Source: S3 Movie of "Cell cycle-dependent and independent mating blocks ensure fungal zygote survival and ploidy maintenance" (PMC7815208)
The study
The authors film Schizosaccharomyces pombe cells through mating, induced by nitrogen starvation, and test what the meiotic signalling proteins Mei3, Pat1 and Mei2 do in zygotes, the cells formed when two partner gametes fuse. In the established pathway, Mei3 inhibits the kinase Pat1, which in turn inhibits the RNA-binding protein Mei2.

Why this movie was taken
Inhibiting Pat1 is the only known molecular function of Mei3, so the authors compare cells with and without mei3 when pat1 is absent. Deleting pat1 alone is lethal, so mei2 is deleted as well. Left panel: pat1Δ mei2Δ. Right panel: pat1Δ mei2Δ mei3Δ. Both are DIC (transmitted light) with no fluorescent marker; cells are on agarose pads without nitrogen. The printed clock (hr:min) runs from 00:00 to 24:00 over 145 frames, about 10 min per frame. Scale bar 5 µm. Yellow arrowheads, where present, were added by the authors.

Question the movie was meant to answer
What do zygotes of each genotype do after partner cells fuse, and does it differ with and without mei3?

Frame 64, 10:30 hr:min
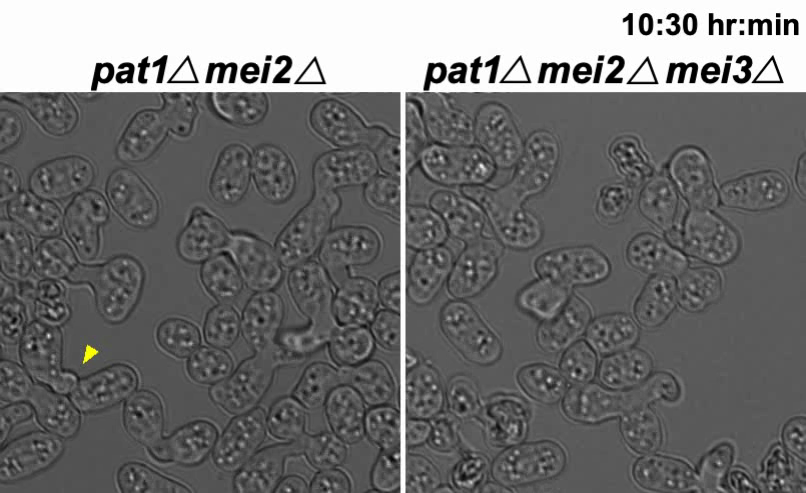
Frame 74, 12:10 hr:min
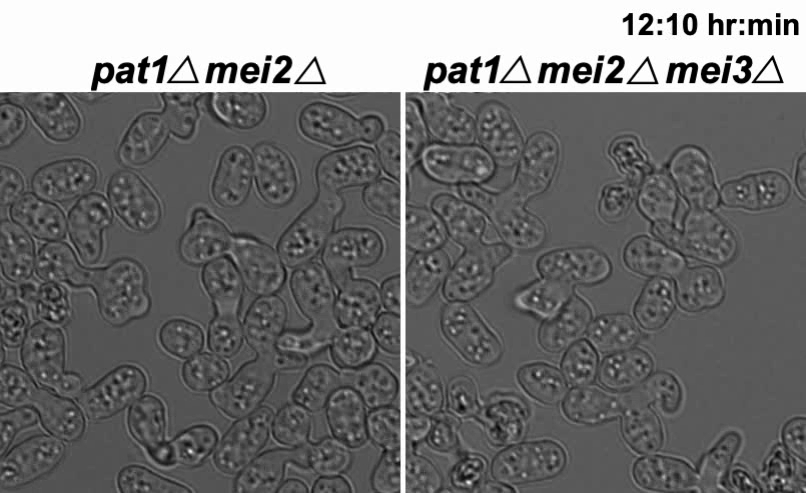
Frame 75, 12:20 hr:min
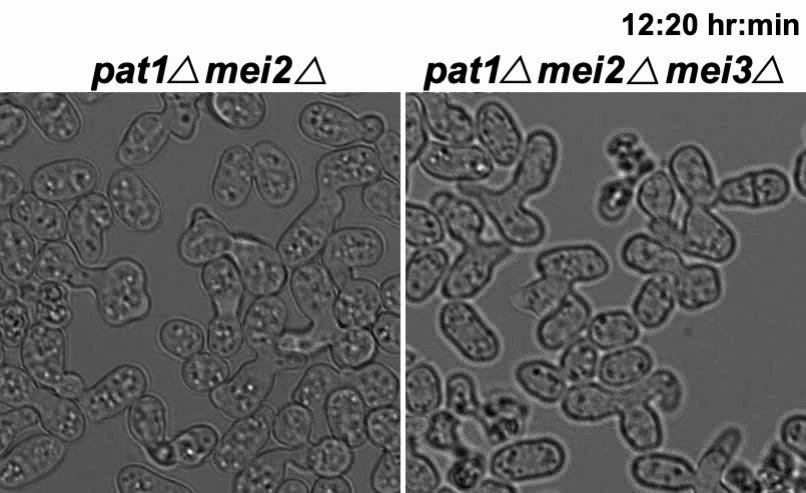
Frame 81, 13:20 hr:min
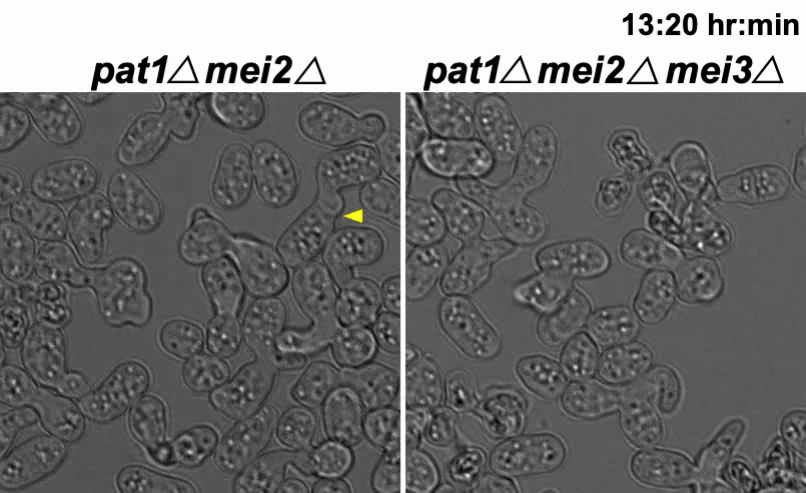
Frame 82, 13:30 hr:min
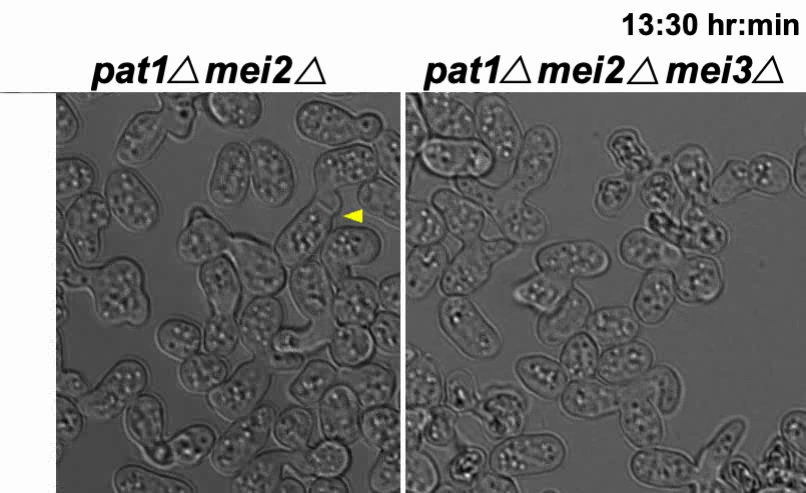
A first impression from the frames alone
Dividing zygotes cut at the neck and leave it as a knob on one daughter. Seen: in each case one product keeps a small rounded remnant of the fusion neck and the other rounds up cleanly. In the second marked zygote a straight line sits at the lower partner's end of the neck from 13:30 to about 14:30. The plane roughly restores the two parental bodies and is asymmetric. Inference: neck geometry, nuclear position or residual fusion-site polarity and wall may place or exclude the division ring. Three cases do not establish a rule.

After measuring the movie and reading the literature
Dividing yeast zygotes split beside their fusion neck
In 8 of 9 clearly dividing fission yeast zygotes lacking Mei2, the new wall formed where the fusion neck meets one parental body, leaving a smooth daughter and one that keeps the neck; in the single zygote with a visible nucleus, the wall formed where the fused nucleus had been.

What is missing comes first. No movie opened shows Mid1, and none shows nucleus and ring in the same dividing zygote, so the cause below is inferred. The tool budget is spent, so no further test could be run.

Zygotes without Mei2 cannot enter meiosis, and about a third divide mitotically instead (paper). Such a zygote is two bodies joined by a neck. The first reader said the wall goes beside the neck and leaves a knob on one daughter. That holds for 3 of 3 named zygotes. In the second marked zygote a straight wall stands at the lower body's end of the neck from frame 82 to 88, the cells part by 90, and the knob stays with the upper daughter. The upper-edge zygote shows a line at 64-67; the first marked zygote shows only a notch at 62; both then carry a lasting knob. Shifted frame 82 and defocused frame 89 do not explain this.

In mei2Δ panels of four other movies I found six dividing zygotes, five cut at one neck end. Together that is 8 of 9, counted by eye and unblinded. The exception, in S2, has an oblique ring inside the neck. The S4 case may have walls at both ends; without it the count is 7 of 8. This is a tendency in zygotes lacking Mei2, not a rule, and it says nothing about other genotypes.

In two S2 zygotes the myosin ring condenses at the neck end; in one of them early spots lie in the body and move to the junction, which geometry could also explain. Neither forms mid-neck and slides. In S10, the one zygote with a traceable nucleus, the fused nucleus rests at the neck's right end, divides there, and the wall appears there. Nuclear segmentation before anaphase failed, so its position is read from the overlay. In S. pombe the ring is placed by nucleus-derived Mid1 (PMC4425460). I therefore favour nuclear position (about 60%), with neck geometry as main rival (about 25%).

In 3 of 3 scorable mei2Δ zygotes the M side keeps the neck: too few to conclude.

The paper's pictures show the offset and knob (Figs 1C, 1D, 6A, S1B), but the passages I read do not discuss placement. What remains new is the 8 of 9 placement at a neck end in these zygotes: a new setting for a known principle.

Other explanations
1. Neck geometry sets or traps the ring at the flare (about 25%; may act with the nucleus). For: 8 of 9 planes at a body-neck junction; in one S2 zygote spots move from the body to the junction; cell shape is cited as helping to maintain ring position (PMC5863765). Against: one mid-neck ring.
2. Residual fusion-site polarity or wall excludes the ring from the neck (about 10%). For: Fig 1H shows Scd2 and Myo52 persisting from the neck in mei2Δ. Against: a mid-neck ring occurs. S4 Myo52/Scd2 was too poor to test this.
3. Planes are random and clear cases were noticed selectively (about 5%). Against: 8 of 9; but the count is by eye and no random-placement model was fitted.
4. Imaging artefact (under 1%): excluded by persistence and by separation of the daughters.

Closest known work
PMC4425460 is the nearest for mechanism (passages opened): S. pombe uses nucleus-derived Mid1; S. japonicus carrying S. pombe Mid1 makes off-centre rings when nuclei are displaced by centrifugation. Same: the ring follows a displaced nucleus. Differs: vegetative cells, artificial displacement, mostly another species. PMC7815208 (source; passages and Figs 1, 6, S1 opened): the same zygotes, division reported, placement not discussed in what I read. PMC5863765 (passages opened): without positional cues rings follow the path of least curvature; cell shape helps maintain position. Differs: spheroplasts, no neck. PMC7814194 (abstract only): nuclear displacement in mitotically arrested S. pombe. What is left as new: placement at one end of the fusion neck in 8 of 9 dividing zygotes lacking Mei2. No paper on this appeared in the searches of openly licensed titles and abstracts, which is limited evidence of absence.

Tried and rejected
Ring forms mid-neck and slides to an end: not seen in 2 of 2 end-of-neck rings. Strict rule that the neck is never cut: rejected by one S2 mid-neck ring. Neck sealed as a separate compartment by two walls: suggested in S4 (73-80), contradicted in S10, where the left daughter's nucleus spans the retained neck with one wall visible, and ambiguous for other knobs in DIC. Myo52/Scd2 as septum marker in S4: too weak and blocky. Automatic nuclear centroids in S10 before anaphase: merged cytoplasm, so not used.

